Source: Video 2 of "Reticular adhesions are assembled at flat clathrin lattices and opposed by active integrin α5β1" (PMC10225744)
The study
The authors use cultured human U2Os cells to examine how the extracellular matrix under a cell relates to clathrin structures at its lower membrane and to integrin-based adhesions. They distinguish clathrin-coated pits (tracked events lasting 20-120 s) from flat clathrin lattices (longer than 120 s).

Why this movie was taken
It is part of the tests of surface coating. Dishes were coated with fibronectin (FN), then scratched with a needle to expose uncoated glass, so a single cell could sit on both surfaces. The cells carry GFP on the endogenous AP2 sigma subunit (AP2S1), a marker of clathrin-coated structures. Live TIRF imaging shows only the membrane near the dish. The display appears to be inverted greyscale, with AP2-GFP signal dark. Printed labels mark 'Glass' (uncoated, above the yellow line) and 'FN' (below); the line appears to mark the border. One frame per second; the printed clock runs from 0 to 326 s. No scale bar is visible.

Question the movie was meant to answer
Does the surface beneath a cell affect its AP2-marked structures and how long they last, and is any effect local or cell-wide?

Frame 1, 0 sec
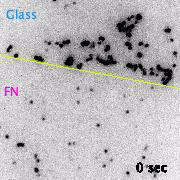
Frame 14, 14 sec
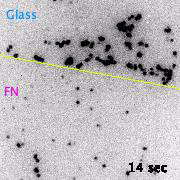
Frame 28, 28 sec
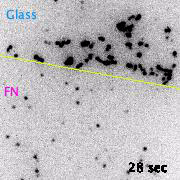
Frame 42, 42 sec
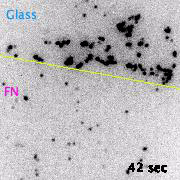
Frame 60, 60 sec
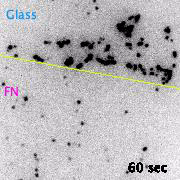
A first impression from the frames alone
Glass coats nearly empty of AP2, then refill at the same place, as if the site outlives the coat. Seen: the bar-shaped border coat shrinks from about 124 s to thin, separated remnants near 190-200 s, then regrows by 240-257 s into a bar of similar position and orientation. The small border coat is strong to about 91 s, a faint remnant near 124-132 s, and compact again by 151-169 s. The coat at the top of the row drops to scattered puncta by 48-58 s and is a strong compact spot again by 162-169 s. Established: lattices in other work sit with integrin αvβ5. Inference: a durable scaffold (integrin cluster, ligand patch or residual clathrin) may mark the site while AP2 comes and goes. On this reading, lattice lifetime is partly the lifetime of the site, and AP2 tracking would either split one site into several tracks or join several coats into one. The notes record pieces of these cycles but not the shared pattern.

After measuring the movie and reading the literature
Clathrin patches on glass thin, then refill
In one cell, 8 of 24 clathrin patches on bare glass lost part of their AP2 marker and regained it in place, but the refilling happened almost entirely beside coat that had stayed, so the movie does not show a marked site that outlives its coat.

The claim that would make this movie new needs two tests. Imaging AP2 with clathrin and integrin beta5 cannot be run here. Asking whether AP2 returns to glass sites it had truly left could be run, and gave little support: away from retained coat, 2 of 31 lost pixels regained AP2.

What is seen is more modest. In one cell, 8 of 24 glass patches fell below 0.7 of their starting AP2 and recovered to at least 0.8; 4 of those fell below half. Two fell without recovering and 14 stayed up. The three coats named by the reader did dim and refill: the bar to 0.58 at frame 192, the small coat to 0.58 at frame 121, and the top coat to about 0.5 twice, at frames 54 and 136. None was empty. Between 83 and 97% of each footprint kept signal at the minimum, and the bar's two ends thinned at different times. The small coat later dimmed again and stayed low.

Focus is unlikely as the main cause: sharpness is constant and traces share no common course. Some regional dimming around frames 105-135 is possible, since haze fell and 5 of 15 traces dipped, and it may deepen the small coat's loss and the top coat's second loss.

Pixels that reached background regained AP2 in 22 of 157 cases, against 0.35% for matched never-occupied pixels. But 20 of those 22 lay within 2.3 px of strong retained coat. Regrowth from what remained explains most of this. Former occupancy still mattered at that distance, 16% versus 0.4%, which leaves room for a faint residue or a marked patch. On fibronectin, where lattices are suppressed, returns far from any coat were clear (28 of 241 pixels, 11 of 32 clusters), as expected of pit hotspots. Video 1 shows above-null return in 8 of 8 panels, laminin weakly, but was not split by distance.

The best account is turnover of lattice edges and subdomains, about 0.75; its molecular cause is untested. In Video 4, beta5 outlasts AP2 without AP2 refilling the old outline.

The source paper uses this movie for lattice proportions; I found no passage or plot about refilling. The nearest known work, PMC2731173, already describes fluctuating plaques and recurrent hotspots, and PMC5511353 large shape fluctuations. What is left is a slower partial cycle in 8 of 24 sites of one cell, of low interest without unclipped multi-channel data.

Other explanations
1. Durable integrin or ligand patch marks the glass site while AP2 leaves: about 0.10. For: former occupancy predicts return near the coat; beta5 has low turnover in adhesions (PMC10920918); in Video 4 beta5 stays while AP2 goes. Against: the deciding test (beta5 with AP2) cannot be run; only 2 of 31 pixels away from retained coat return; in Video 4 the remaining beta5 patch does not regain AP2 in its old outline, only briefly; return also occurs on fibronectin.
2. Repeated pits at a hotspot: about 0.10 for the glass sites. For: the near-empty border dot; on fibronectin, 28 of 241 lost pixels more than 7 px from any strong coat return (11 of 32 clusters; null 0.4%), as at the hotspots of PMC2731173. Against, for glass: extended shapes and continuous residue.
3. Focus, evanescent-field or membrane-height change as the main cause: about 0.05. For: haze dip and 5 of 15 traces dipping at frames 105-135. Against: constant sharpness, no common course, bar and first top-coat minima at other times.
4. Display clipping: not a cause; it hides losses.

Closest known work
NEAREST: PMC2731173 (Saffarian 2009; opened, passages). Plaque intensity "often undergoes prominent fluctuations" during the plaque's life, and pits form one after another at hotspots. Same: loss and gain of coat at a fixed place. Differs: faster fluctuations, other cells.
PMC5511353 (Leyton-Puig 2017; opened, passages): large coats show quick, large fluctuations in shape and density, and some dissociate into smaller pieces. Same: partial loss. Differs: HeLa, clathrin light chain, serum stimulation.
PMC10920918 (opened, passages): beta5 as a low-turnover scaffold while accessory proteins exchange. Differs: no AP2 gap and return.
PMC10225744 (source; opened, passages).
PMC8979592, PMC13012621: abstracts only, models of large or flat lattice assembly and disassembly.
LEFT AS NEW: the slower 50-130 s partial cycles in 8 of 24 glass sites of one U2OS cell, and the distance-split return test.

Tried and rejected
First regions were mis-scaled and included the blank last frame; redone in checks. In a check several labels were duplicates (small, pair and elongated coats merged), so correlations were recomputed on 15 unique traces. Outline overlap was rejected as proof of memory because the sites were not vacated. The pooled pixel test was first read as evidence that place predicts return in general; the distance split narrowed it to pixels beside retained coat on glass. Normalised whole-site refills in Video 1 were not used: bleaching correction inflates them (18 normalised versus 9 raw on uncoated glass). Laminin in Video 1 is weak because its null is 3%. Videos 3 and 4 jump between frames with contrast scaling, so dips there were not counted.

